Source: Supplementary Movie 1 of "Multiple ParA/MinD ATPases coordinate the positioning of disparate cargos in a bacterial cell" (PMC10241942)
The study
The authors work with Halothiobacillus neapolitanus, a slow-growing, rod-shaped, sulfur-oxidizing bacterium (doubling time about 6 h) whose single chromosome encodes seven putative ParA/MinD-like ATPases. They delete these genes one at a time and image fluorescently labelled cell components.

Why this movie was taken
It follows the chromosome in live cells with and without Hn2335, a putative parA gene located near the replication origin. Top row (A): wild type. Bottom row (B): ΔHn2335 deletion mutant. Columns: nucleoid (DNA stained with SYTOX, magenta), ParB (ParB-mNeonGreen, green, used to tag the origin region of the chromosome) and merge; overlap appears whitish. Cells appear dark on a blue background, which is probably phase contrast showing the cell outline, as stated for the companion movies. The cells grow on agarose pads. The printed clock runs from 00:00 to 08:57 h:min; the methods give one frame per 2.5–5 min. There is a scale bar in the merge panels; its length is not given in the text available.

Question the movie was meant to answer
Where are the ParB foci and the DNA over time as cells grow and divide, and does this differ between wild-type and ΔHn2335 cells?

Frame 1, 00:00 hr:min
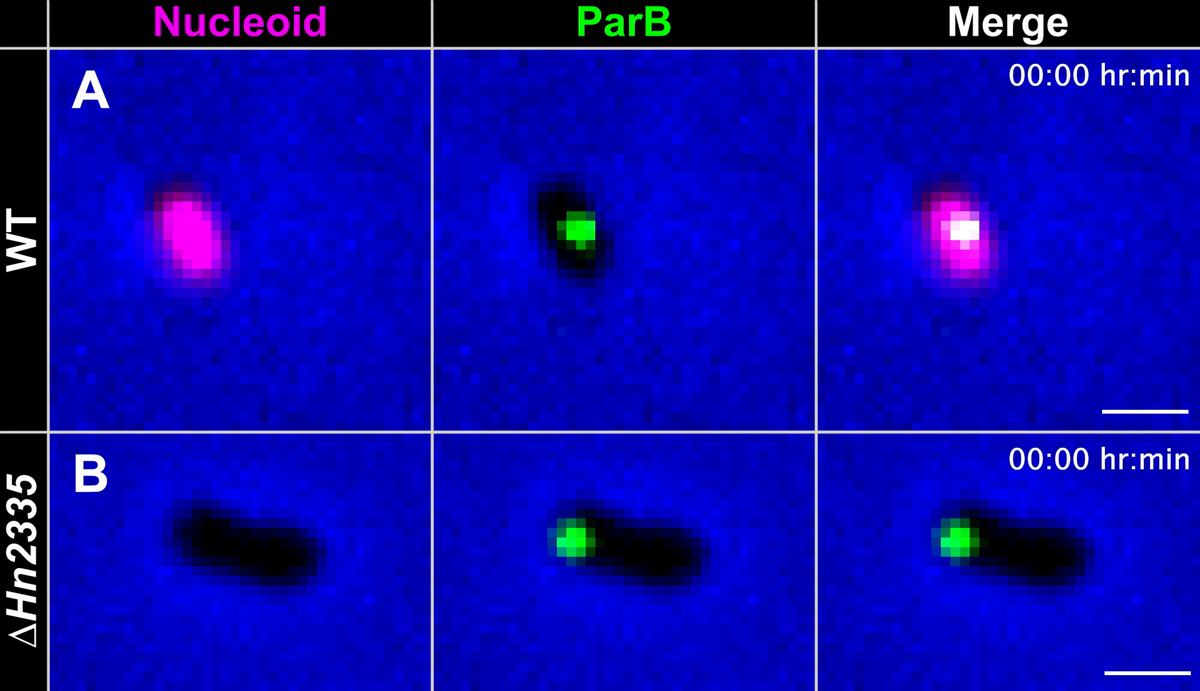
This bacterium has to hand one copy of its single chromosome to each daughter, and the movie tests whether Hn2335 does that job. In well-studied ParABS systems, ParB loads at parS sites near the replication origin and spreads into a dense cluster. ParA-ATP coats the nucleoid, and ParB triggers its ATP hydrolysis and release, so duplicated origins follow the retreating ParA gradient apart before the cell divides. Without ParA, ParB can still mark an origin, but sister origins should lose their directed separation, risking daughters with too much DNA or none.

The wild-type cell is short, probably early in its cycle. Its SYTOX-stained nucleoid fills most of the cell, and a single ParB focus lies on the DNA near mid-cell, consistent with one origin region or sisters still too close to resolve.

The ΔHn2335 cell is longer, with a faint waist that might be an early division site. It shows no detectable nucleoid signal, and its one ParB focus sits at the extreme pole. It may be anucleate after an earlier failed segregation, with ParB clustered at the pole without DNA. Poor SYTOX entry could look the same, however, leaving an unseen origin under that focus. One frame cannot decide between these.

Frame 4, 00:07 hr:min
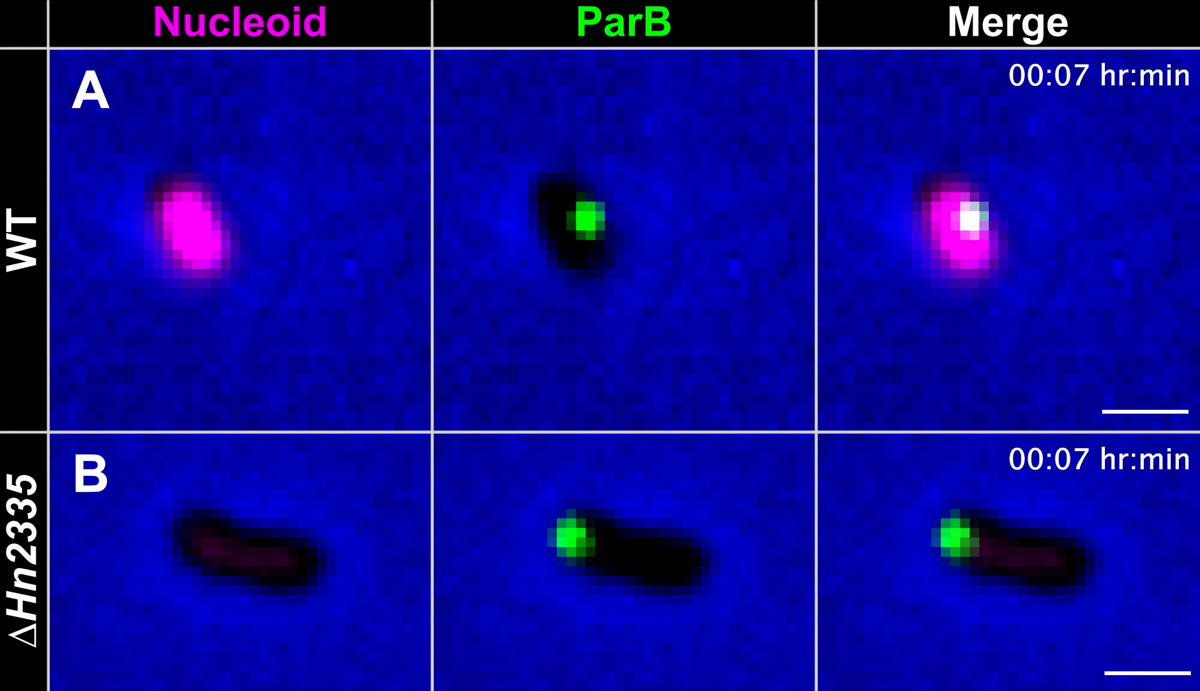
The ΔHn2335 cell is beginning to show SYTOX signal, which weakens my earlier suggestion that it is anucleate. A very faint signal appears by about 2 min and strengthens slightly over the next 5 min, spreading along the cell's long axis. No process could make a chromosome that fast in a cell that takes about 6 h to double, so the dye is probably entering slowly and binding DNA that was already there. Weak dye binding to RNA, or a general rise in background, could also give such a dim, even signal; a further rise into a compact nucleoid would favour DNA.

The mutant's ParB focus stays at the same pole, off the end of the faint signal, with no second focus.

In the wild-type cell, the single ParB focus remains on the nucleoid, with only a tiny displacement that does not amount to segregation. Neither cell has visibly grown or divided.

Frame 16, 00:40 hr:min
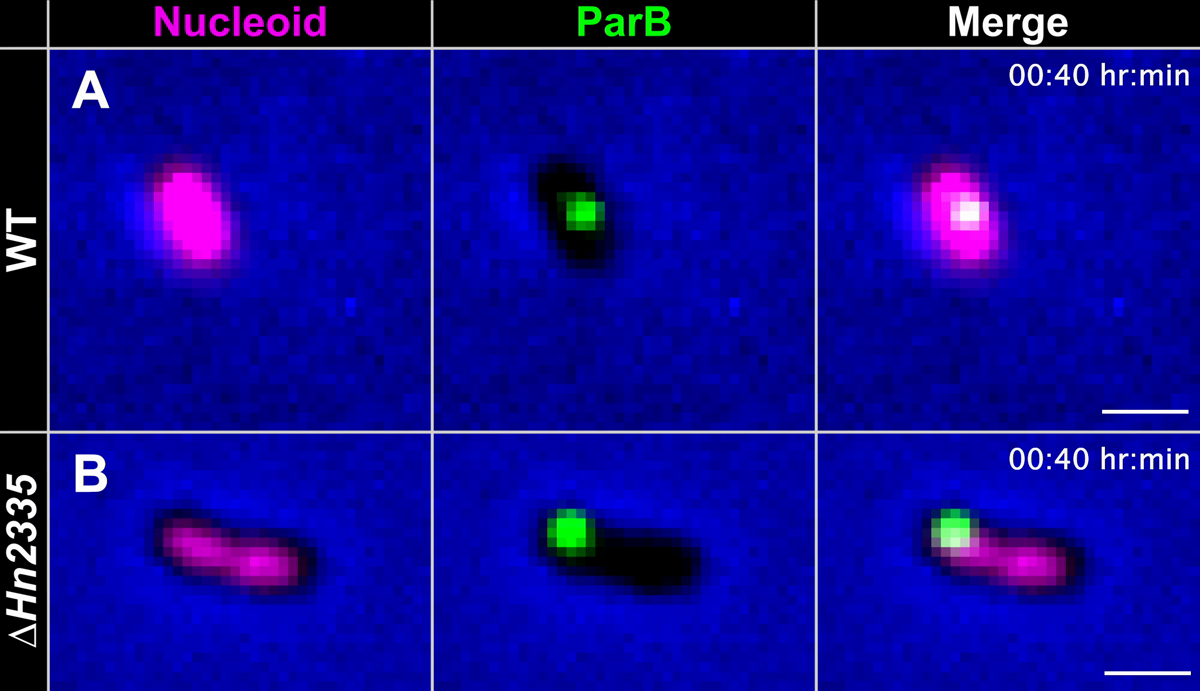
The ΔHn2335 cell almost certainly contains DNA, so my early suggestion that it was anucleate was wrong. Its SYTOX signal has climbed steadily over half an hour and resolved into two joined lobes on either side of the faint waist, as expected if dye is slowly reaching an existing chromosome. The wild-type nucleoid also brightens in this period, although much of it already saturates the display, so dye is probably still loading in both strains and the mutant simply starts later. That makes membrane damage specific to the mutant less likely, without excluding it.

The mutant's single ParB focus has stayed at its pole, partly overlapping the end of the nearer lobe. The farther, brighter lobe has no visible focus. If the lobes are two separating nucleoids, their origins may be clustered together at one pole, as loss of a ParA could cause. One bilobed chromosome with a polar origin would look the same.

The wild-type focus jitters around mid-cell on the nucleoid without net travel, consistent with confined origin motion before segregation. Both cells lengthen by roughly 8% between 00:07 and 00:40, close to what a 6 h doubling time predicts, so both are growing.

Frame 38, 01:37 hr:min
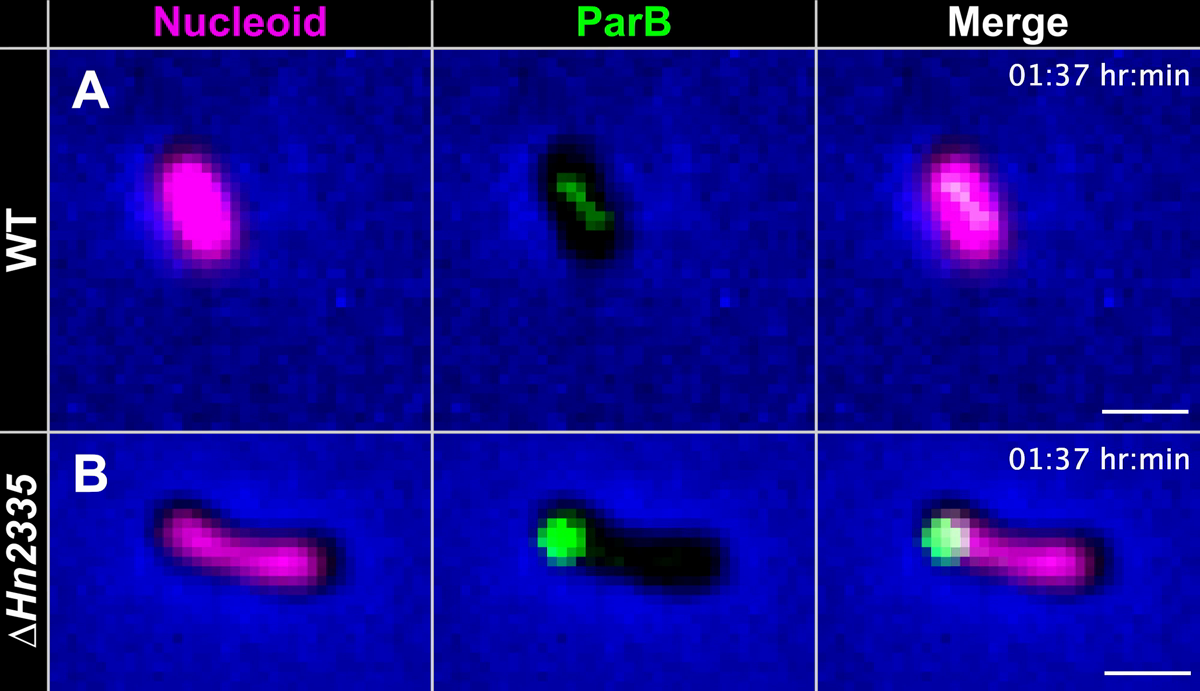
The wild-type cell may be starting to separate duplicated origins. Its ParB focus wandered slightly on the nucleoid as a compact spot until about 01:25. It then dimmed and stretched along the long axis, was compact again at 01:35, and by 01:37 is a dim line of two joined patches, roughly either side of mid-cell. Sharing ParB between two sister origins would make each patch dimmer, and alignment with the cell axis is what ParA-driven pulling would predict. A decondensed cluster, fast motion or slight defocus could look similar, so lasting separation is needed to confirm it.

The ΔHn2335 cell has lengthened by about 15% since 00:40, at least as fast as a 6 h doubling time predicts. That growth argues against serious membrane damage behind its dye uptake. Its DNA now forms a more continuous band, weakening my suggestion of two separating nucleoids. ParB stays in one bright cluster near the pole, so any duplicated origins inside it have not visibly parted, although the cluster saturates the display and very close neighbours would not show.

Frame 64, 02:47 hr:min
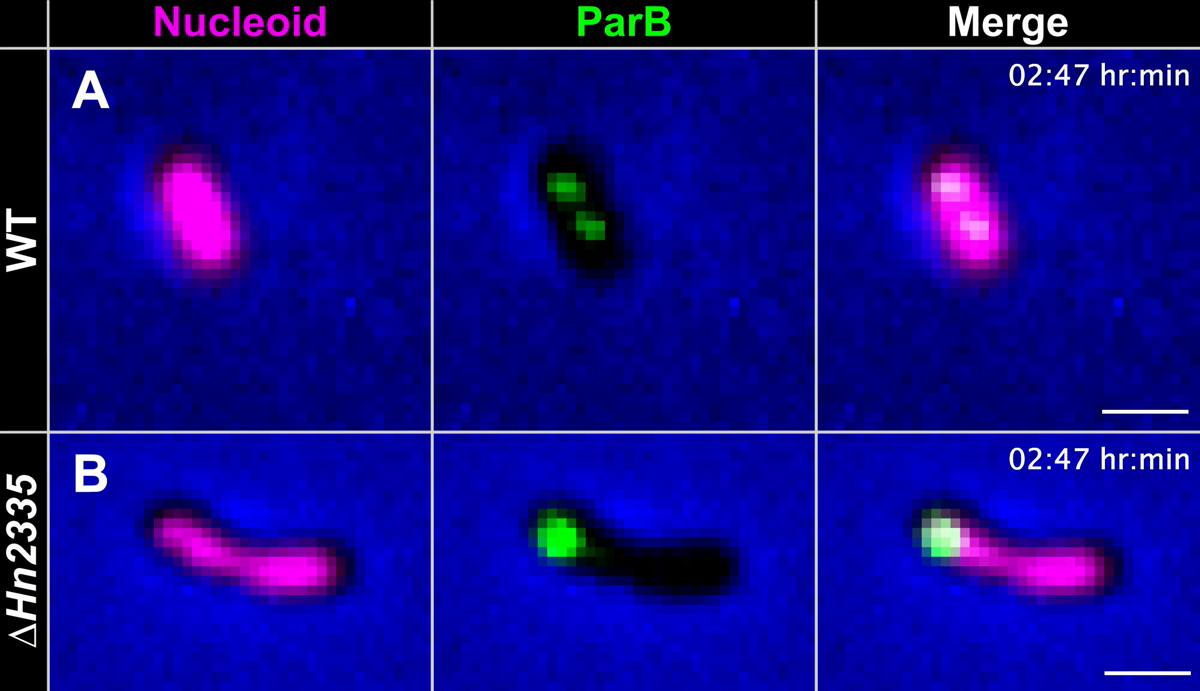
The wild-type cell now probably carries two sister origins, but they part haltingly. After the first stretch, its ParB patches drew close and merged at 01:55, then appeared as a bright focus with a fainter partner around 02:00–02:12, and merged once more at 02:22. They parted again by 02:25 and have stayed resolved on the nucleoid in every frame for the 20 min since, about a third and just under two-thirds of the way along the cell. This supports my earlier suggestion of duplicated origins, although not a steady, one-way pull. Weak or fluctuating ParA capture, or residual cohesion between sisters, could cause such reversals; movement through focus could account for some of the changing brightness.

The ΔHn2335 cell lengthens by about another tenth, while its ParB remains one bright cluster in the same end of the cell. Between about 01:50 and 02:30 the cluster shifted inward, reaching roughly a quarter of the cell length from the pole and exposing DNA on its polar side, then moved most of the way back, so it is probably confined there rather than rigidly anchored. More of the SYTOX-stained DNA lies in the opposite half, with no visible ParB focus. Growth without origin separation fits a partitioning defect, but replication status remains unknown.

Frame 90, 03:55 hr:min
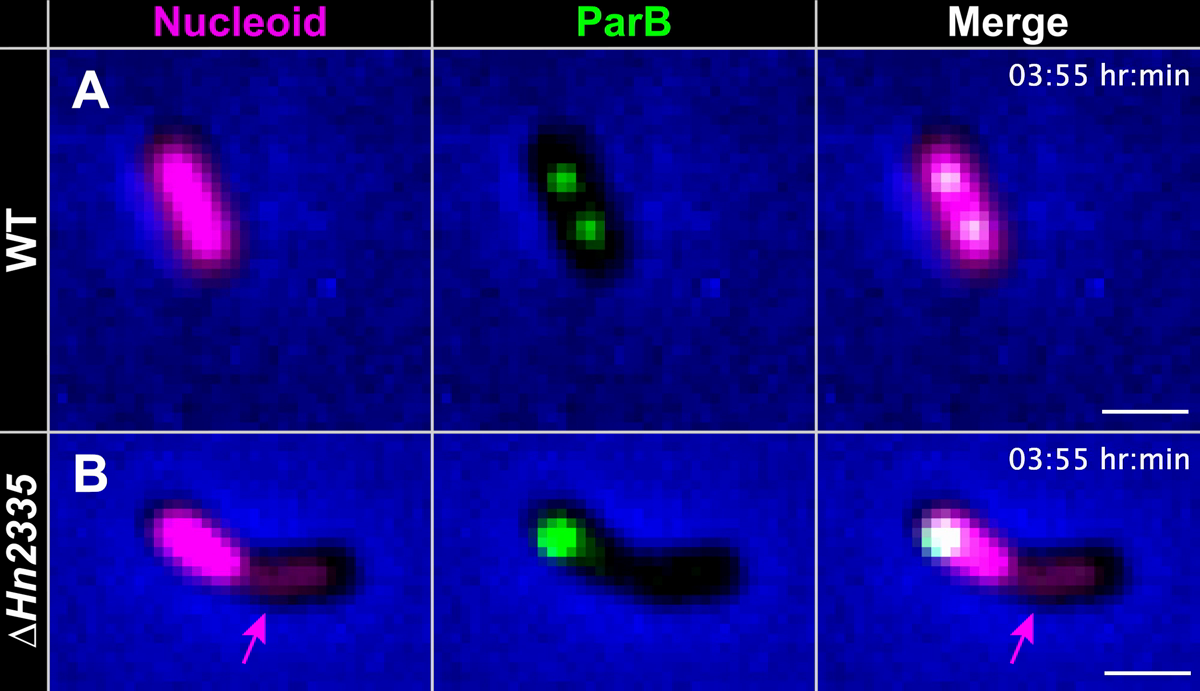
The ΔHn2335 cell is emptying one half of its DNA into the other. Until about 03:25 the half farther from ParB held more SYTOX signal. By 03:32 the two lobes were nearly equal and thinly joined at the waist, and by 03:55 the far half has lost roughly 70% of its signal while the ParB-side half has gained nearly as much, with the total almost unchanged. This reciprocal change favours transfer over DNA breakdown or dye loss, and suggests the lobes were one connected DNA mass, not two separated nucleoids. Probably a division septum is closing over trapped DNA, and an FtsK/SpoIIIE-like translocase is pumping it through. In E. coli, FtsK can move up to 80% of a chromosome across a nearly closed septum at about 1,700 bp/s, so in tens of minutes, and it drives DNA into the compartment holding the origin (PMC5345879). The speed and direction here, toward the half with ParB, fit that pattern. Neither septum nor motor is seen. The cell has almost stopped lengthening, as if envelope growth has turned to the division site or slowed.

ParB stays near its pole, so the far half, without a visible origin, is losing most of its DNA. The wild-type origins have stayed resolved for over an hour and sit farther apart on an elongating nucleoid, supporting true duplication, despite flickering focus brightness.

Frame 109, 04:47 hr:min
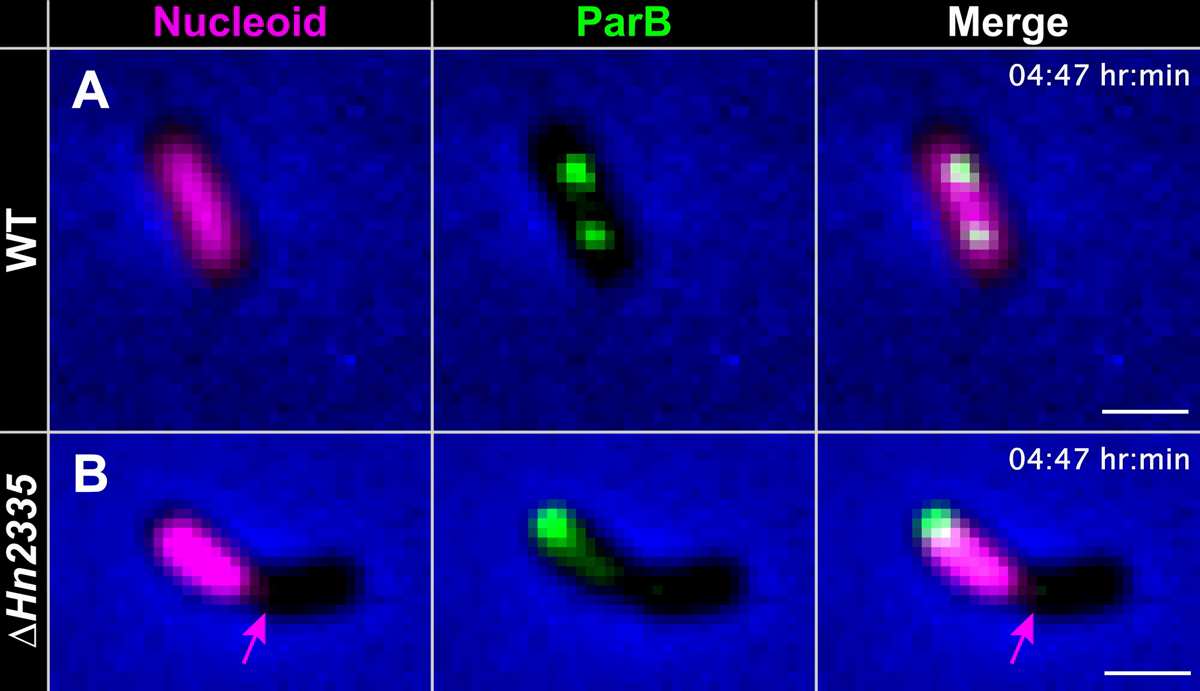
The ΔHn2335 cell has finished clearing nearly all detectable DNA from one half, making a probable anucleate daughter. The residual SYTOX signal vanished first toward the far pole, shrank to a faint patch beside the waist by about 04:12, lingered there until after 04:30 and was almost gone by 04:47. Retreat toward the waist favours DNA being pulled through it over degradation in place; a septal translocase remains my guess. The last trace went more slowly than the main transfer.

The mutant's main ParB cluster is back at the extreme pole, but a dim ParB haze now extends through the DNA-filled half and stops near the waist. ParB may be binding loosely along the crowded DNA. Spillover from the intense SYTOX signal is possible but less likely, because the wild-type nucleoid also saturated the display earlier and showed no such haze. Whether the septum has closed is unresolved.

The wild-type origins remain separate, at about a third and just over two-thirds of the cell length, their spacing fluctuating with only a slight net gain. The nucleoid's SYTOX signal falls by over a tenth in single-frame steps at 04:27 and 04:40, holding steady in between. Such sudden drops fit a change in focus or imaging better than DNA loss or gradual bleaching. The nucleoid has not split, so origin separation precedes visible bulk DNA segregation.

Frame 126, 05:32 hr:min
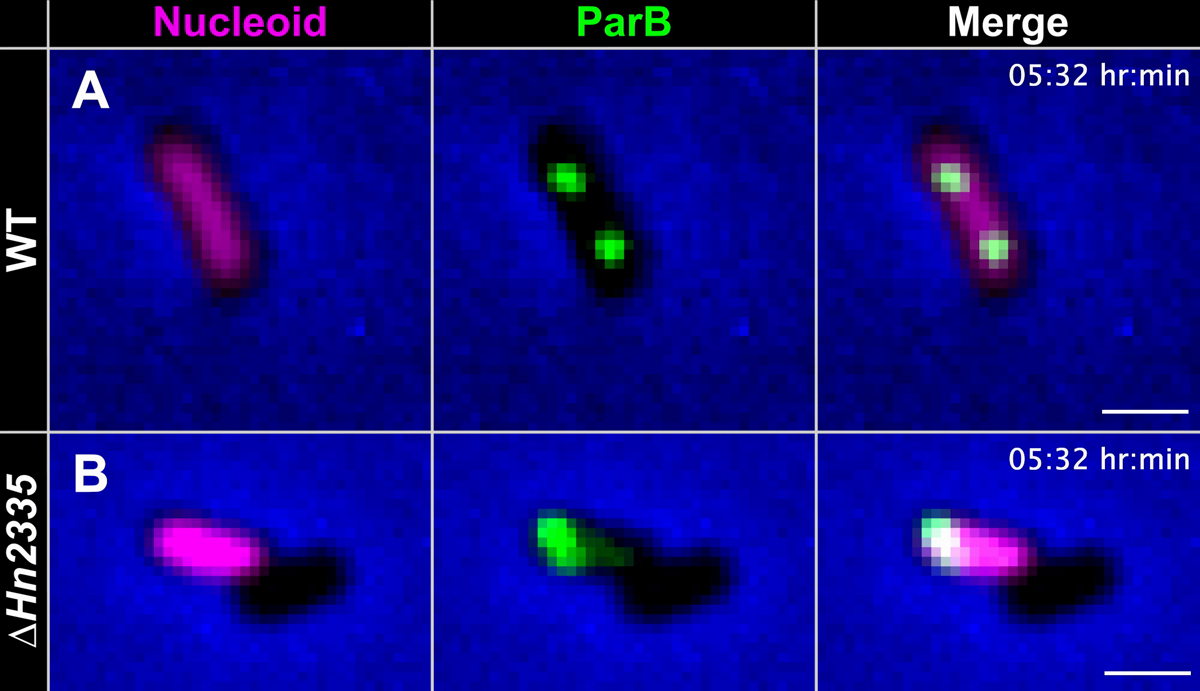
The ΔHn2335 cell has divided into one daughter holding all the detectable DNA and one with none. The two halves stayed end to end through 05:20, then within the 2.5 min to 05:22 they swung to a new angle and slipped partly past each other, and they stayed that way. Independent movement suggests that the septum has closed and the daughters are held only by loose wall contact. So sudden a shift, in a cell that had barely lengthened for over two hours, points to the last shared wall giving way rather than to slow pushing by growth.

Inside the DNA-filled daughter, the ParB cluster loosens from its pole. It stretches into two joined patches by 04:55, partly re-merges around 05:07–05:20, then shows two lobes again at 05:22–05:25. Probably duplicated origins were clustered together and both ended up in this daughter, although a reshaping single ParB cluster remains possible. The empty daughter has no ParB focus.

The wild-type origins fluctuate in spacing but average about a sixth farther apart than in the previous interval, in opposite cell halves. Their nucleoid remains undivided; its SYTOX signal drops again in steps around 05:00, as before, with no change in DNA arrangement.

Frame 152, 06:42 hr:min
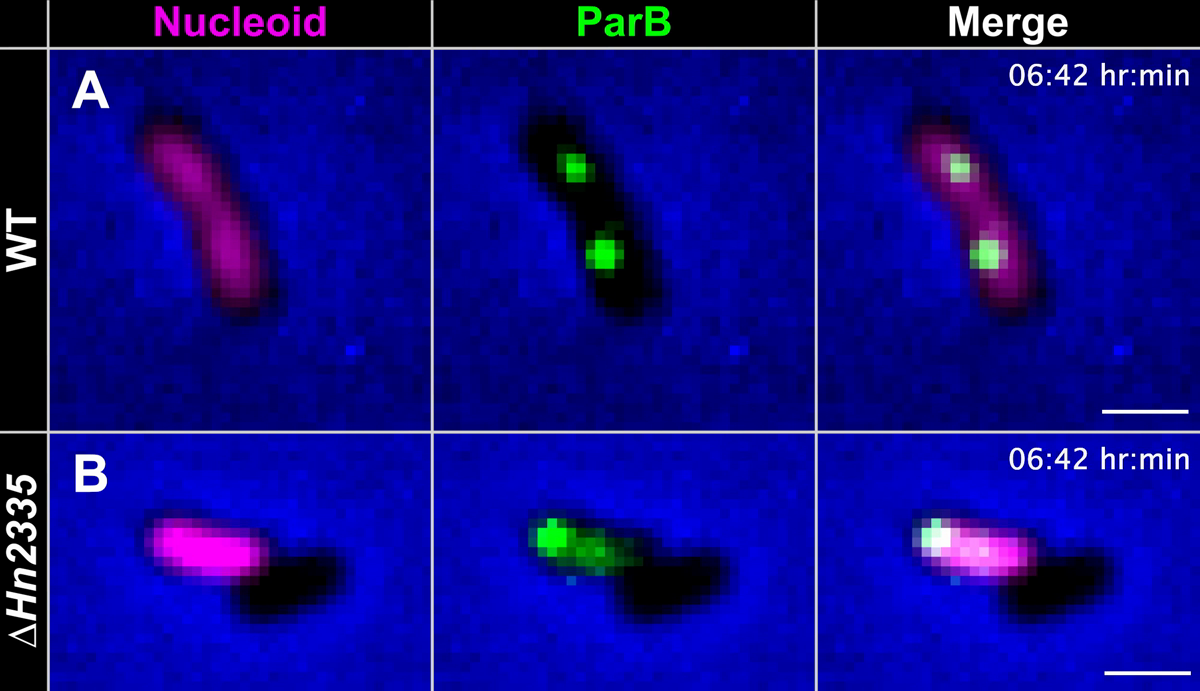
The wild-type cell is now starting to divide its bulk DNA, hours after its origins first parted. By 06:30–06:42 the nucleoid has thinned at mid-cell, leaving two still-joined lobes, and the cell, about a fifth longer than at 05:32, bends with a shallow waist there. This probably marks early constriction, though no septum is visible. Each lobe carries one ParB focus. The origins drew closer by 05:55, jumped apart by 06:07, then kept fluctuating, but on average they sit close to the quarter positions, near 0.27 and 0.68 of the cell length, and their mean spacing grows as the cell does. They are therefore probably being held near the middle of each future daughter, not drawn to the poles.

In the DNA-filled ΔHn2335 daughter, ParB stretches inward and by 06:30 resolves into a polar focus and a second one nearer the daughter's middle, strengthening the case that duplicated origins were trapped together. By 06:42 the inner focus is a diffuse patch, so stable separation is not shown. This daughter lengthens by only some 7%, against about a fifth in wild type, so holding the DNA has not restored normal growth. The sister still lacks detectable DNA and ParB and does not elongate at all, as expected without a chromosome.

